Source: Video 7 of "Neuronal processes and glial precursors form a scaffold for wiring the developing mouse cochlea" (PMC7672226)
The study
The authors use time-lapse confocal imaging of cultured embryonic mouse cochleae, and reconstructions from fixed tissue, to examine how spiral ganglion neurons (SGNs) extend peripheral processes from the ganglion toward the organ of Corti, and what surrounds those processes as they grow.

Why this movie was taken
It is one of several two-colour movies of SGN processes and glial precursors together. The explant is from a ~E14-E14.5 Neurog1CreERT2; Ai14; PLP-GFP embryo, untreated. Red is tdTomato in a sparse, random subset of SGNs, so not every neuron is visible; green is PLP-GFP in glial precursors. It is a single two-colour view at the wavefront, meaning the most distally extended processes. Cochleae were imaged in the mid-base at 37 °C with a 60x oil lens; the general methods give 7-14 min between images. The clock is hh:mm and reads 06:00 in the last frame. A title card comes first. No scale bar is seen in the frame supplied.

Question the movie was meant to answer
How do the SGN process and the glial precursors behave over time, and is there any relation between their movements?

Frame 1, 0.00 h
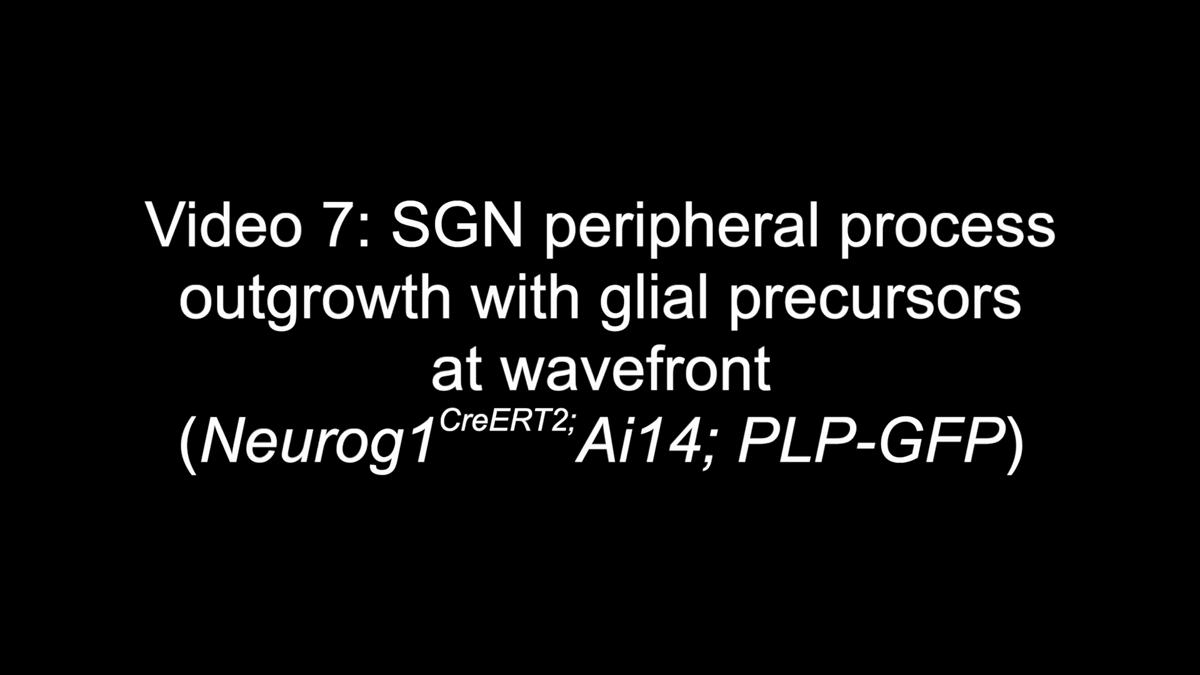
Around E14, spiral ganglion neurons in the mouse cochlea are sending peripheral processes out from the ganglion, through mesenchyme, toward the organ of Corti, where they will later contact hair cells. Each process ends in a growth cone, whose actin-driven filopodia and lamellipodia probe the surroundings while microtubules consolidate the shaft behind. The glial precursors, derived from neural crest, share this territory and will later give rise to the Schwann cells and satellite glia of the auditory nerve; elsewhere in the peripheral nervous system, such cells often migrate along axons and depend on axonal signals such as neuregulin.

Here tdTomato fills a random few neurons, so single processes can be followed, while PLP-GFP reports the glial precursors. A dark gap may therefore hold unlabelled neurites or mesenchyme. The movie probes the wavefront, where the most distal processes have few or no older neurites ahead to follow. The glia could trail the neurites, advance with them, or already lie ahead as a possible substrate, and correlated movement alone would not show which cell guides the other.

The opening frame is only a title card naming the wavefront and genotype; no cells are visible, so the starting arrangement of neurite and glia is still unknown.

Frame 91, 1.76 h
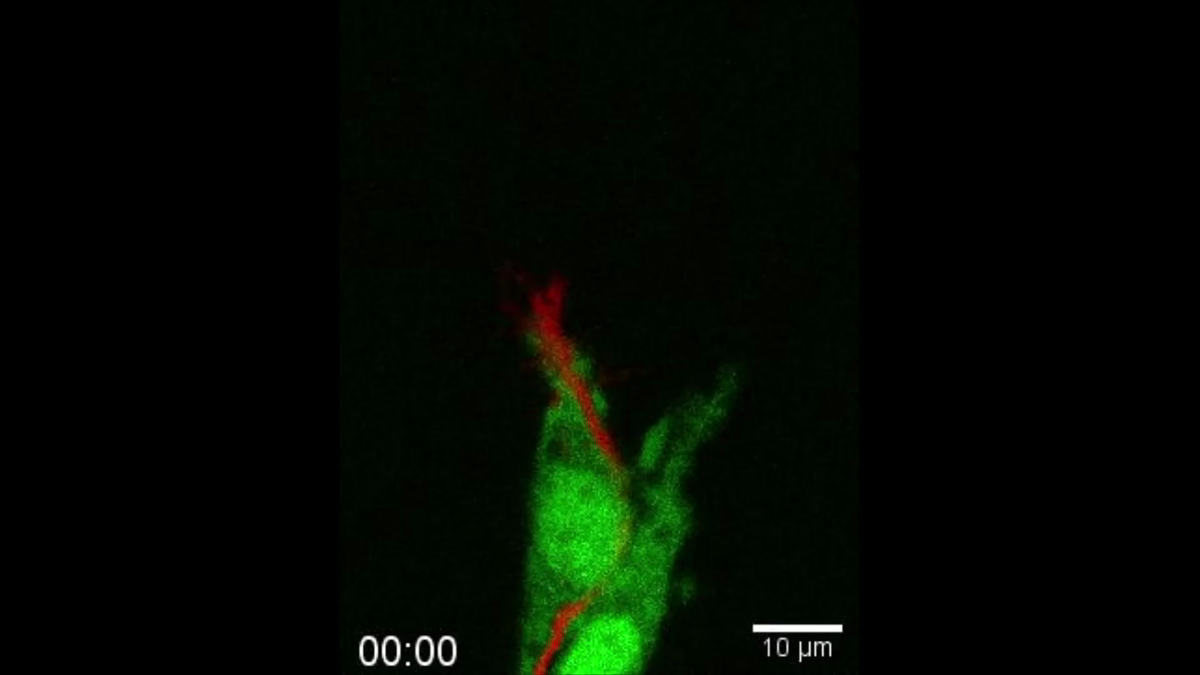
Imaging starts here (clock 00:00), and the neurite and glia are already in close company at the wavefront. The tdTomato-filled SGN process follows a glial precursor, bending around its cell body and then running along its tapering leading process. The bright oval is probably the nucleus, where free GFP collects in the thickest part of the cell. The shaft dims beside it, perhaps because it passes beneath or out of the focal plane, so contact is likely but not resolved.

The growth cone flares and sends faint protrusions roughly 5-7 µm past the glial tip, while fine side filopodia leave the shaft. The neurite tip is therefore slightly ahead, but glial cytoplasm reaches almost to the growth cone, so the glia are not simply trailing far behind. A neighbouring glial precursor extends a branched process in another direction with no labelled neurite on it; it may be exploring independently or following an unlabelled one. One time point cannot show who leads.

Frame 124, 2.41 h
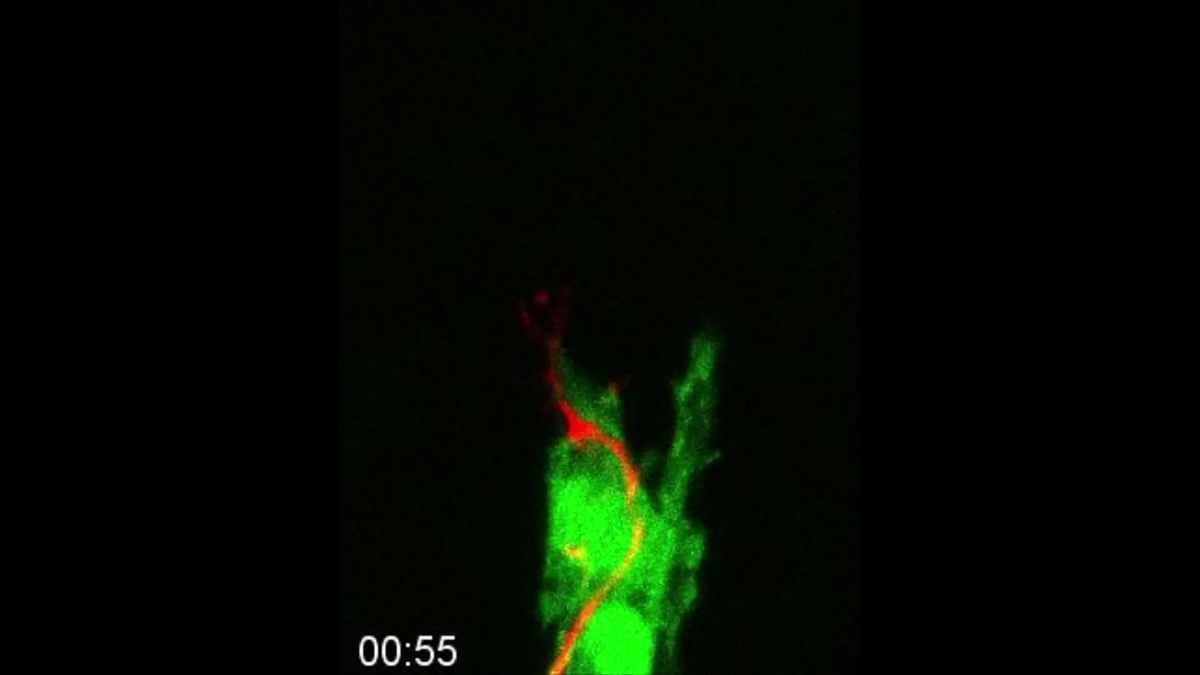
The SGN process spends this interval exploring without net advance. Its growth cone throws out one filopodium about 8 µm long at 00:15, loses it, and ends roughly where it began, on a thinner, dimmer distal shaft. tdTomato-filled cytoplasm instead gathers in a swelling at the glial cell's distal edge, where a side branch forms, perhaps as a second site of probing. A short twig also leaves the base of the shaft, over the glial soma.

The glial precursor is far less steady. Its leading process reaches almost to the growth cone until 00:15, then draws back about 14 µm by 00:45, leaving the distal neurite without detectable glial cover, and regrows about 9 µm by 00:55 as a lobe between shaft and side branch. The neurite tip therefore persisted through a glial withdrawal longer than a nucleus, though its thinning at the same time could mean lost support, partial withdrawal or defocus.

The neighbouring glial process swings nearly parallel to the neurite and extends about 4-5 µm with no labelled axon on it, so this neurite is not its track. The shaft is now continuous beside the nucleus, so the earlier dimming was probably focal.

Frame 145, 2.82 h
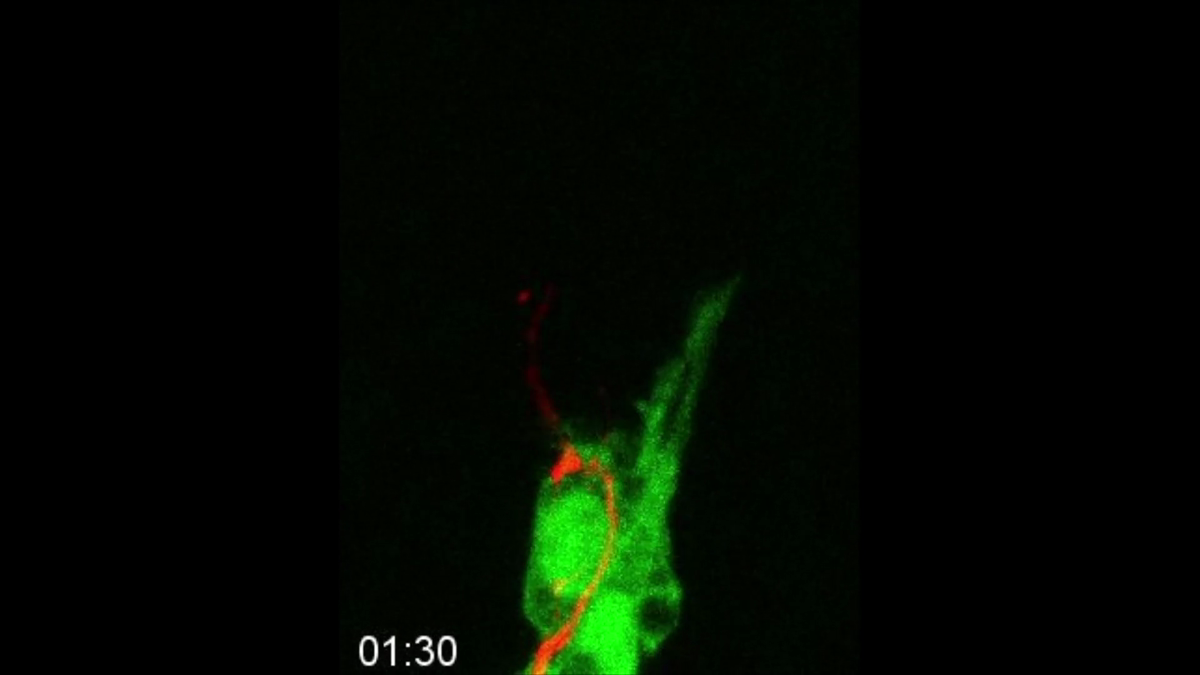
The SGN process stalls while its distal segment empties. Its tip stays in place, but the growth cone shrinks to a small bead and a fine strand, and the shaft becomes beaded by 01:15 and faint by 01:30. Side filopodia reach out around 01:05, then disappear, and tdTomato remains concentrated in the swelling at the glial edge. Cytoplasm is probably draining from an anchored tip before partial retraction, though defocus may add to the final dimming. The adjacent glial lobe is largely gone by 01:05 and its cell body settles back toward the next nucleus, taking the swelling with it and perhaps stretching the distal neurite.

The neighbouring glial precursor advances by over half a nuclear length, mostly before 01:10. Its thin leading process holds, then fills out by 01:30, with its tip now level with or slightly beyond the labelled neurite's. A side protrusion probes toward the neurite's side branch at 01:20 and is gone by 01:30. This glial advance therefore does not depend on forward growth of the labelled neurite, although an unlabelled axon could still guide it.

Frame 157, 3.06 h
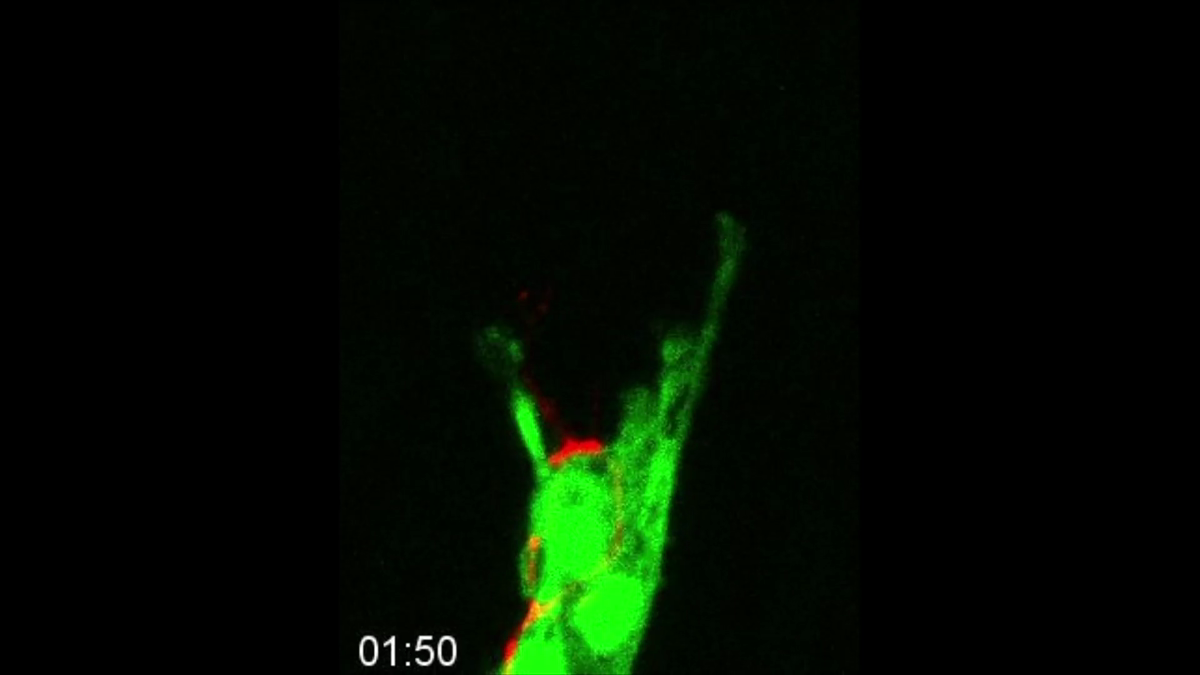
The glial precursors push forward while the labelled SGN tip stays parked. The glial cell under the neurite sends out a new process from its distal shoulder by 01:40. It starts beside the neurite, meets or overlaps its distal shaft by 01:45, and by 01:50 has a narrow stalk with a lobed tip. It probably probes by actin-driven protrusion, and its start off the axon argues against simple tracking along it. The neighbouring precursor extends by more than half a nuclear length, and its tip now clearly passes the labelled neurite's, with a second lobe filling in behind. Its nucleus begins to edge forward too, by about 3 µm.

The neurite's distal segment fades further, yet tip beads hold position, so the partial retraction I suggested has not occurred. The swelling spreads into a band over the glial soma and sends an arm down the flank away from the neighbour. The twig at the shaft's base lengthens up that same flank to meet it, so by 01:45 tdTomato nearly encircles the soma. The main shaft stays continuous along the flank facing the neighbour. Side branches are thus probably exploring the glial surface while the original route is kept.

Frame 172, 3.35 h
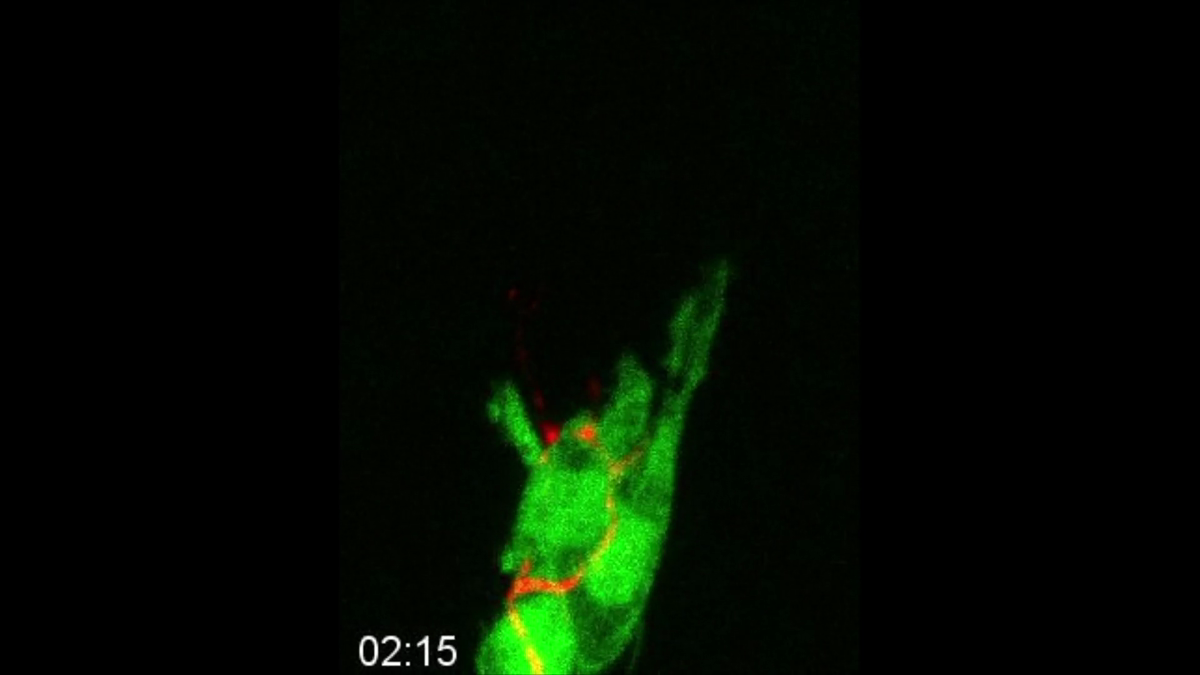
The SGN process keeps its original route around the glial cell body and starts a new branch from it. The shaft along the flank facing the neighbouring glial precursor thins or leaves focus briefly at 02:05, then is continuous and thicker by 02:10. On the opposite flank the basal twig shortens to a stub, so the near-encirclement does not close into a second route. The shaft's base becomes sharply bent by 02:15 as another glial soma moves up against it from behind, probably pushing the flexible axon aside.

The distal tip stays parked. By 02:15 the swelling has split into two beads with a glial lobe between them, and a side branch leaves the shaft toward the neighbouring glial precursor, possibly testing it as a substrate.

The glial fronts lose ground: the first cell's process collapses by 02:10 and regrows by 02:15, while the neighbour's tip withdraws about 5 µm as its shorter lobes ruffle. Yet the neighbour's nucleus moves forward by about 5-6 µm and comes to lie alongside the shaft, so its cell body advances while its tip withdraws. Neither movement is matched by the neurite tip. The general GFP dimming at 02:00 is probably optical.

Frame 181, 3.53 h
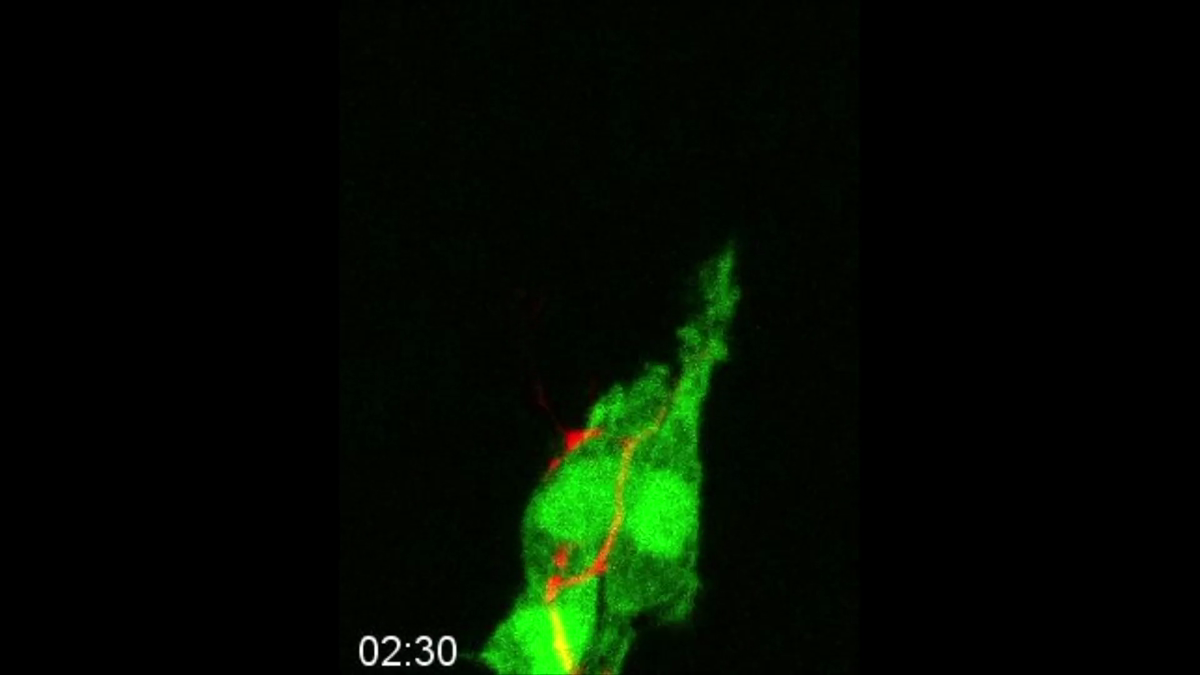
The SGN process is redirecting its growth onto the neighbouring glial precursor. Its side branch, still short at 02:20, reaches that cell's leading process by 02:25, and by 02:30 runs as a thin, continuous strand along its base, with fainter tdTomato perhaps farther out. The glial process was already there, so this branch arrives on pre-existing glia. That fits use of the cell as a substrate, although overlap does not prove adhesion and an unlabelled axon could share the track.

The old distal segment fades almost completely, while the two beads at its base merge into one swelling still linked to the shaft by a thin strand. The shaft itself keeps its place, so the neuron is giving up a tip and growing from a side branch farther back. On the flank away from the neighbour, the swelling's arm and the basal twig remain as separate short pieces. Cytoplasm is probably withdrawing from the old tip, with some defocus possible.

The first glial cell's process beside the old branch shortens and is gone by 02:30. The neighbour's tip surges until 02:25, then gives back much of that gain, while its nucleus keeps moving forward, about 7 µm in fifteen minutes. Neither its tip cycling nor its soma advance simply copies the neurite.

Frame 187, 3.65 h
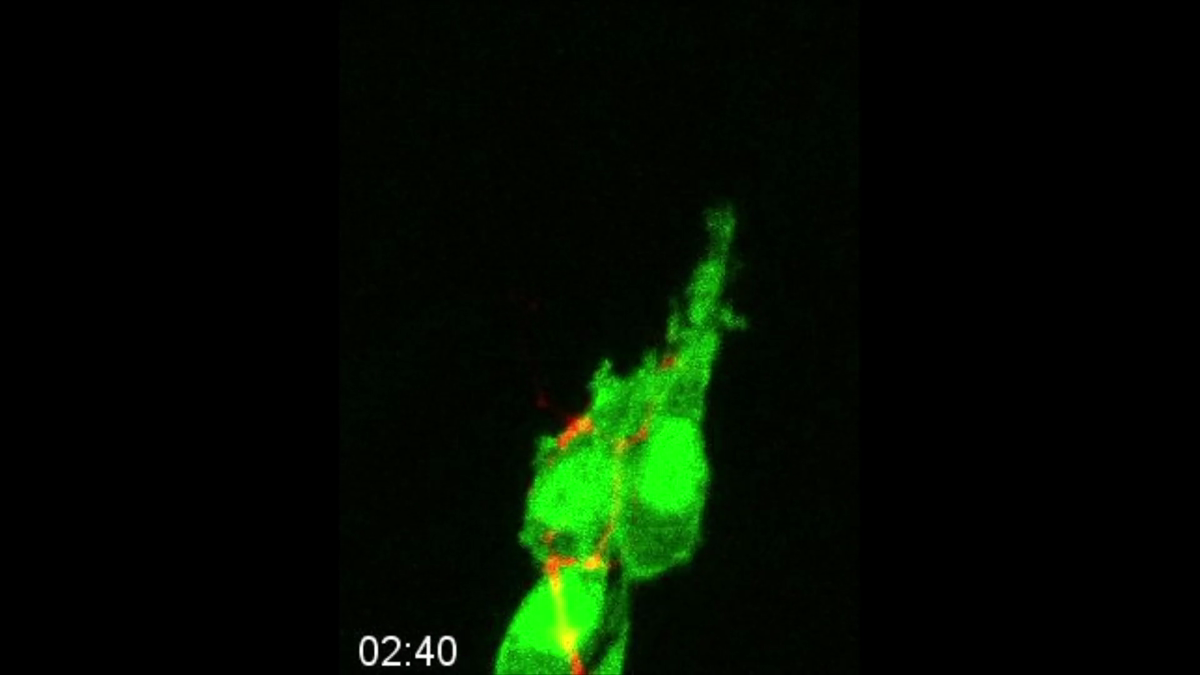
The neighbouring glial precursor keeps bringing its cell body forward, and now its tip moves with it. Its leading process regains about 4 µm by 02:35 and then holds, while its nucleus advances by a similar distance, in two roughly equal steps, and its trailing cytoplasm rounds up behind. The nucleus was already advancing while the tip withdrew, so it does not need each new reach. This is migration, probably with actomyosin contraction helping draw the nucleus and rear forward. The nucleus slides past a nearly stationary bend in the adjacent neurite, so the motion is not simply tissue drift. The next glial cell back also moves up behind.

The new SGN branch ends in a small bulb on the pre-existing glial process by 02:35, probably a compact growth cone, and edges forward by 02:40. Glial cytoplasm extends well beyond it, so on this route the glial cell is clearly ahead of the labelled neurite. The branch dims and looks patchy, perhaps from defocus.

The old distal segment is reduced to faint beads. Its swelling persists, with short-lived protrusions of the first glial cell forming beside it.

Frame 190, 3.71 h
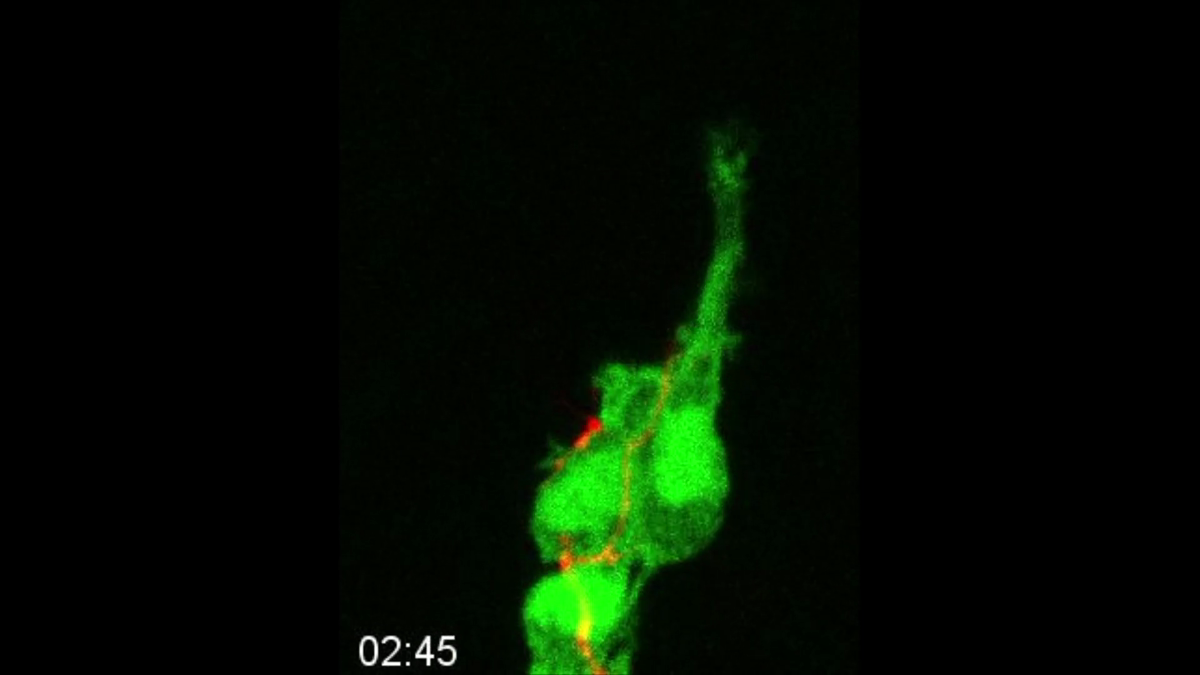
The neighbouring glial precursor sends its leading process forward in a fast surge while its cell body almost pauses. The tip gains most of a nuclear length in five minutes, and the process narrows into a slim stalk ending in a splayed, finely fringed tip, much like a growth cone. The nucleus moves less than 2 µm, slower than in the previous ten minutes, so reach and nuclear movement are only loosely coupled. Actin-driven protrusion probably supplies the reach.

The new SGN branch is now one continuous strand along the base of that process, so its earlier patchiness was probably focal. Its bulb has become a tapered tip that creeps only slightly forward. The glial tip therefore pulls away, now lying about two nuclear lengths ahead of the labelled neurite, and does not need a matching advance from it.

The old distal beads are almost gone. tdTomato gathers at the end of their swelling, which still sends out faint filopodia, so this site remains exploratory.

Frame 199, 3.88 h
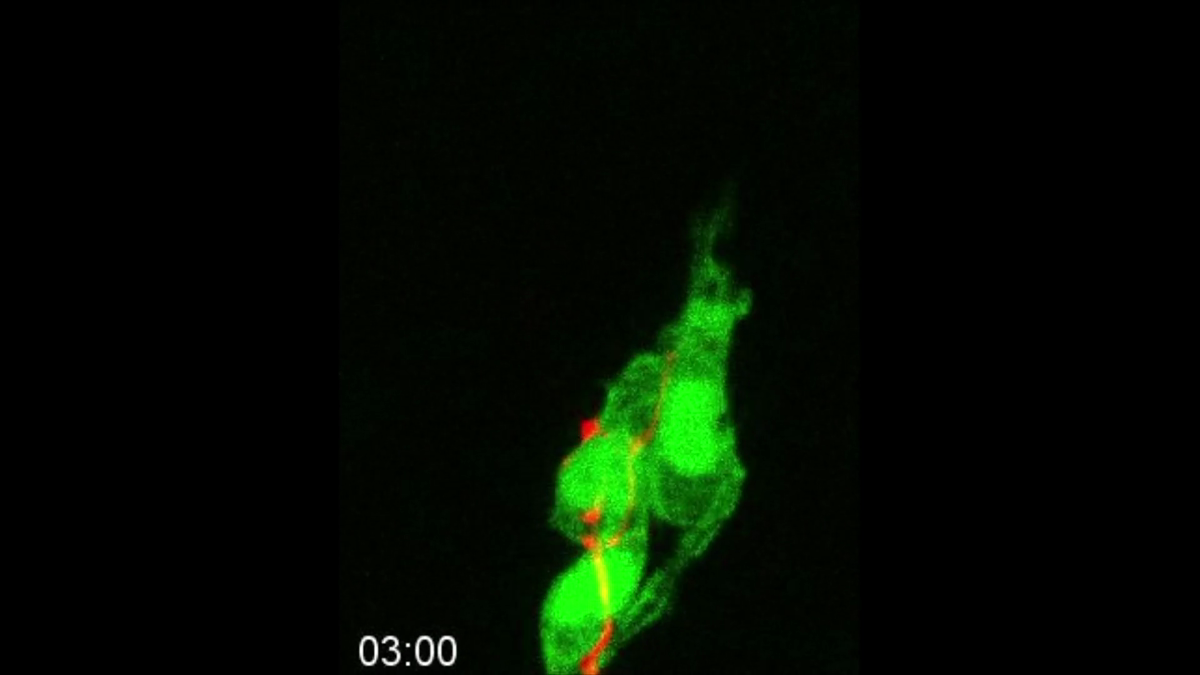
The neighbouring glial precursor withdraws its long reach while its cell body keeps coming forward. Its tip falls back by about a nuclear length by 02:50, leaving a shorter, thicker process that narrows to a wispy tip by 03:00. Meanwhile its nucleus gains roughly a quarter to a third of its length against the nearly fixed bend in the neurite. The surge was thus exploratory, and the nucleus again advances as the tip withdraws; actomyosin contraction probably contributes to both. A glial process from behind also reaches this cell's outer flank by 02:55, probably a follower, though it could be a trailing tether.

The new SGN branch makes no net advance and does not withdraw with the glial tip, which remains ahead of it. Its brief patchiness at 02:50 is probably focal.

A very fine strand rises from the old swelling at 02:50 and is gone by 03:00, either a long filopodium or a remnant of the old distal segment. At the base of the shaft, tdTomato thickens into a stub reaching over the first glial soma, probably renewed sprouting of the basal twig.

